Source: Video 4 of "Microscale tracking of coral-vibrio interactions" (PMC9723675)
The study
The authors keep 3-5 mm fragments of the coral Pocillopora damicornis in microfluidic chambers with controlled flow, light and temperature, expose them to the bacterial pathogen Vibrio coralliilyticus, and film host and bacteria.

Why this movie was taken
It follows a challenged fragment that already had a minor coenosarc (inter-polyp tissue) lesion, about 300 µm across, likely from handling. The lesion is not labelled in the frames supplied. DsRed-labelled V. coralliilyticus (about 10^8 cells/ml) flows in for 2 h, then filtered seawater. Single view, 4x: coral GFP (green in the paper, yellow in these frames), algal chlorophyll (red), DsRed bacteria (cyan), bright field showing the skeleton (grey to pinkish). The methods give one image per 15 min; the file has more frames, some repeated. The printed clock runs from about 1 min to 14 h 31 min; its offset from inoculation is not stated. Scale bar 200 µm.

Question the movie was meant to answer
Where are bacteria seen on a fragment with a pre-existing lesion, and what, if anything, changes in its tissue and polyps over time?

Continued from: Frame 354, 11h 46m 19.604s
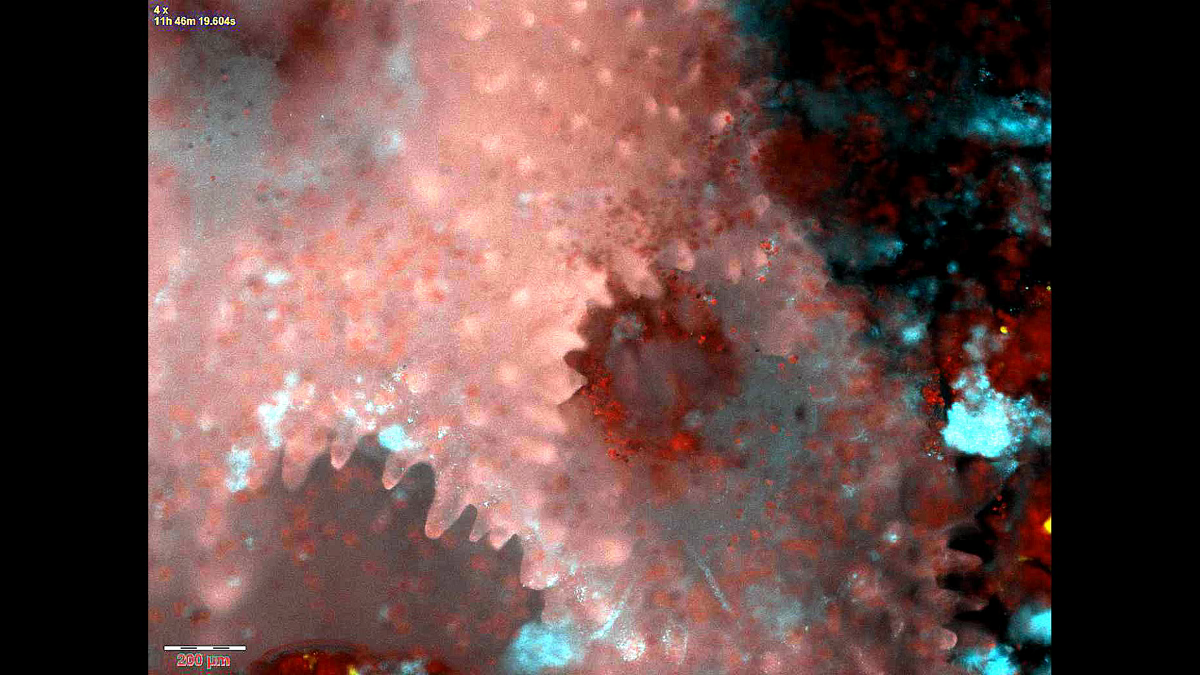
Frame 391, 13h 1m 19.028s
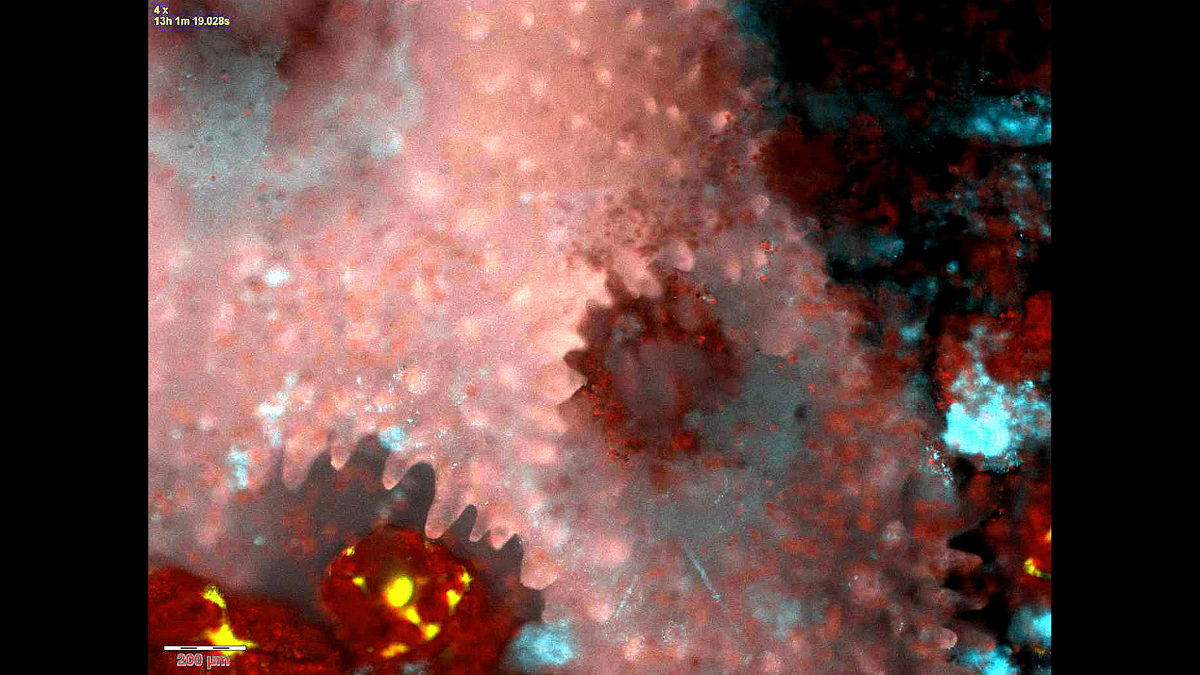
The organised tissue in the emptied lower cup keeps returning, and it looks like living polyp rather than debris. A lobe rises at 12h 1m, and by 12h 16m a knobbly, algae-dense mass about 640 µm across fills much of the cup. By 12h 31m it is almost out of view, then by 12h 46m a broad lobe with a bright GFP centre and smaller patches around it has advanced again. By 13h 1m that lobe has narrowed and shifted about 90 µm toward the middle polyp, keeping its GFP pattern, while more of its neighbour has come into view. A central spot ringed by patches suggests an oral disc, with muscle contraction narrowing the body. Such large, reversible excursions fit a loose polyp trapped there as well as an anchored one, so I now favour neither.

Bound *Vibrio* continue to thin near the cup and in the water beside the fragment, probably as cells or mucus are carried off, and have not visibly colonised the returning lobe.

At the fragment's edge, the algal cluster beside the DsRed aggregate has dispersed, leaving a short trail of DsRed particles. The outer mass's GFP has again rearranged. The middle polyp's algal clusters look weaker, suggesting symbiont loss or defocus.

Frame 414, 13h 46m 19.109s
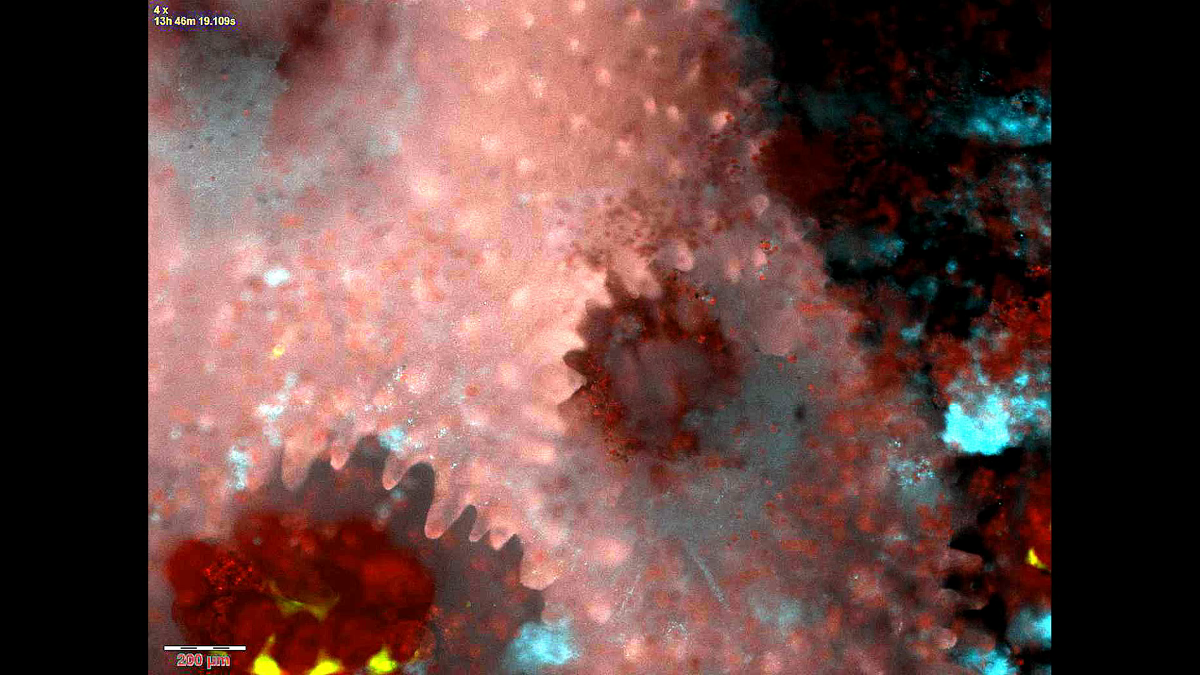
The tissue in the emptied lower cup is still highly mobile, so it probably keeps working muscle or cilia despite hours outside its normal seating. At 13h 16m the neighbouring lobe swells upward at the cup's outer side; by 13h 31m the lobe with the GFP centre lies about 120 µm lower than at 13h 1m, its oral pattern intact. By 13h 46m a single algae-dense mass about 650 µm across fills the lower cup. Its blunt, rounded knobs resemble tentacles or contracted body wall, and its GFP is now a faint central strand with three bright patches farther out. The two lobes may have come together, or one polyp may have rolled and expanded; much of the mass is defocused, so fusion cannot be claimed. Dense chlorophyll argues against wholesale symbiont loss.

A small GFP spot appears on the bare skeleton above the cup at 13h 46m, perhaps a shed scrap of oral tissue.

At the fragment's edge, the DsRed trail beside the aggregate has gone and a particle cluster now lies on the nearby surface, suggesting redistribution of mucus-bound *Vibrio*. The middle polyp remains granular, and coenosarc has not regrown between the polyps.

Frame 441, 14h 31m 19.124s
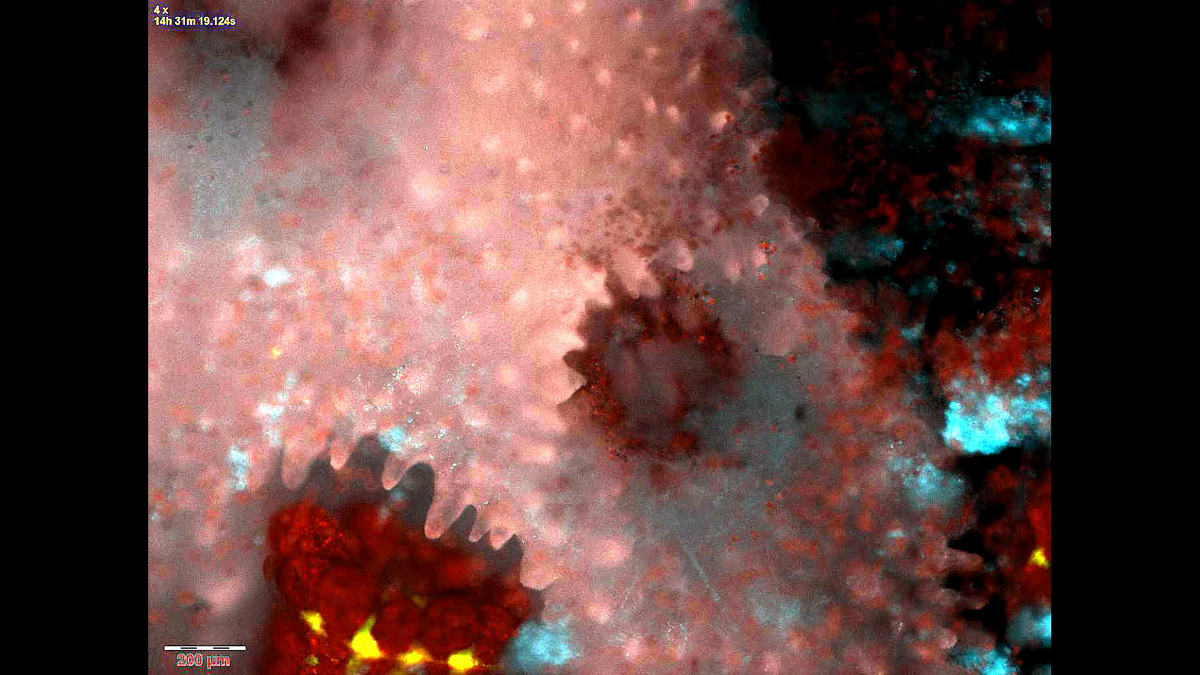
The organised tissue in the lower cup is still moving and now looks more like a loose or loosely tethered polyp. By 14h 16m nearly the whole algae-dense mass has shifted about 250 µm toward the middle polyp, both flanks together and at similar width, so cilia, muscle or flow has probably carried it bodily instead of just extending one side. Its crowded, rounded knobs resemble contracted tentacles, favouring one rolled polyp over fused lobes, though two lobes with separate GFP lay here an hour earlier. By 14h 31m it has tilted or contracted, with its upper knob lowered and GFP patches rearranged. Dense chlorophyll and a clear outer margin suggest coherent, symbiotic tissue, but its origin remains unproven.

The edge mass's GFP patch has shifted slightly, while its neighbouring DsRed aggregate shows no growth and bacterial patches elsewhere stay faint. The middle polyp persists only as dim granular chlorophyll in its cup. The coral has thus lost its connecting coenosarc and much of its polyp tissue, starting from the lesion side, while at least one polyp-like body remains active. With no wounded but unexposed fragment here, *Vibrio*, handling injury and stress cannot be separated as causes.

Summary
A small lesion widened until the coral lost its connecting coenosarc, and its polyps then met different fates. At 1m an algae-free area roughly 0.4 mm across lay between the upper polyp and the fragment's edge. Its radius grew from about 0.25 mm to 0.36 mm by 1h 16m and 0.41 mm by 2h 1m. DsRed haze filled the seawater from 31m to 2h 16m; bacteria gathered first at polyp mouths, then along the lesion's rim from 1h 16m, and peaked on the strip beside it at 2h 16m. By 2h 46m most coenosarc algae had gone and skeleton lay exposed.

The lower polyp tipped out of its cup intact by 3h 31m, trailing a strand, and the cup was nearly empty by 4h 1m. The upper polyp's oral GFP faded by 5h 1m. The middle polyp became granular and lost nearly all its GFP by 6h 31m. Edge tissue rounded up within a clear covering (6h 31m to 10h 16m). From 10h 31m, algae-dense tissue with organised GFP repeatedly re-entered the lower cup. Blurred algae seen later over the skeleton, the empty cup and the water are probably shed cells.

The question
The movie answers much of this. Bacteria appear at polyp mouths (16m–1h 16m), along the lesion's rim (1h 16m–2h 1m), on the strip between lesion, middle polyp and edge (2h 1m–2h 16m), in mucus-like strands, on the middle polyp's flank, and on the emptied cup's rim. Cover on the strip rose from about 5,000 to 36,000 µm² in 30 minutes, too fast for division alone, so capture contributed. The lesion did expand, the coenosarc was lost, the polyps beside it declined, and the lower polyp left. The lesion is identified by its algae-free, sharp-edged area, since nothing labels it. In the companion movies, an unchallenged fragment and a challenged one without symptoms both kept their coenosarc, while another challenged fragment lost it. This links loss to challenge, but no wounded, unexposed fragment is shown, so *Vibrio* and injury cannot be fully separated.

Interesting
1. The lesion was already widening by 46m, before bacteria were visible at its rim. Wound contraction or tension could begin the retreat, with bacteria exploiting it; dissolved proteases or too few cells to detect could also explain it. The order is fairly certain, the cause is not. Wounded fragments in clean seawater or cell-free supernatant, imaged every minute with a host viability dye, would separate these.

2. Polyp fate differed with distance. The middle and upper polyps, about 0.9 mm from the lesion's centre, lost oral GFP in place, whereas the lower one, about 1.5 mm away, came out whole with GFP and algae. More distant polyps may have time for bail-out before damage arrives. With three polyps, confidence is low; the returning tissue may not be the same polyp, and the upper one may only have withdrawn. Wider views of many wounded fragments, tracking each polyp, would test this.

3. Fixed DsRed patches on bare skeleton and in the water enlarged in clean seawater, then faded. A water spot grew from about 75 µm² at 5h to 1,900 µm² at 9h and was nearly gone by 14h 31m, while a chamber deposit did not fade. Multiplication on products of dying tissue, followed by dispersal, would fit; gathering of shed cells is the alternative. Confidence is moderate. Higher-magnification imaging with inert fluorescent beads as a passive control would decide.

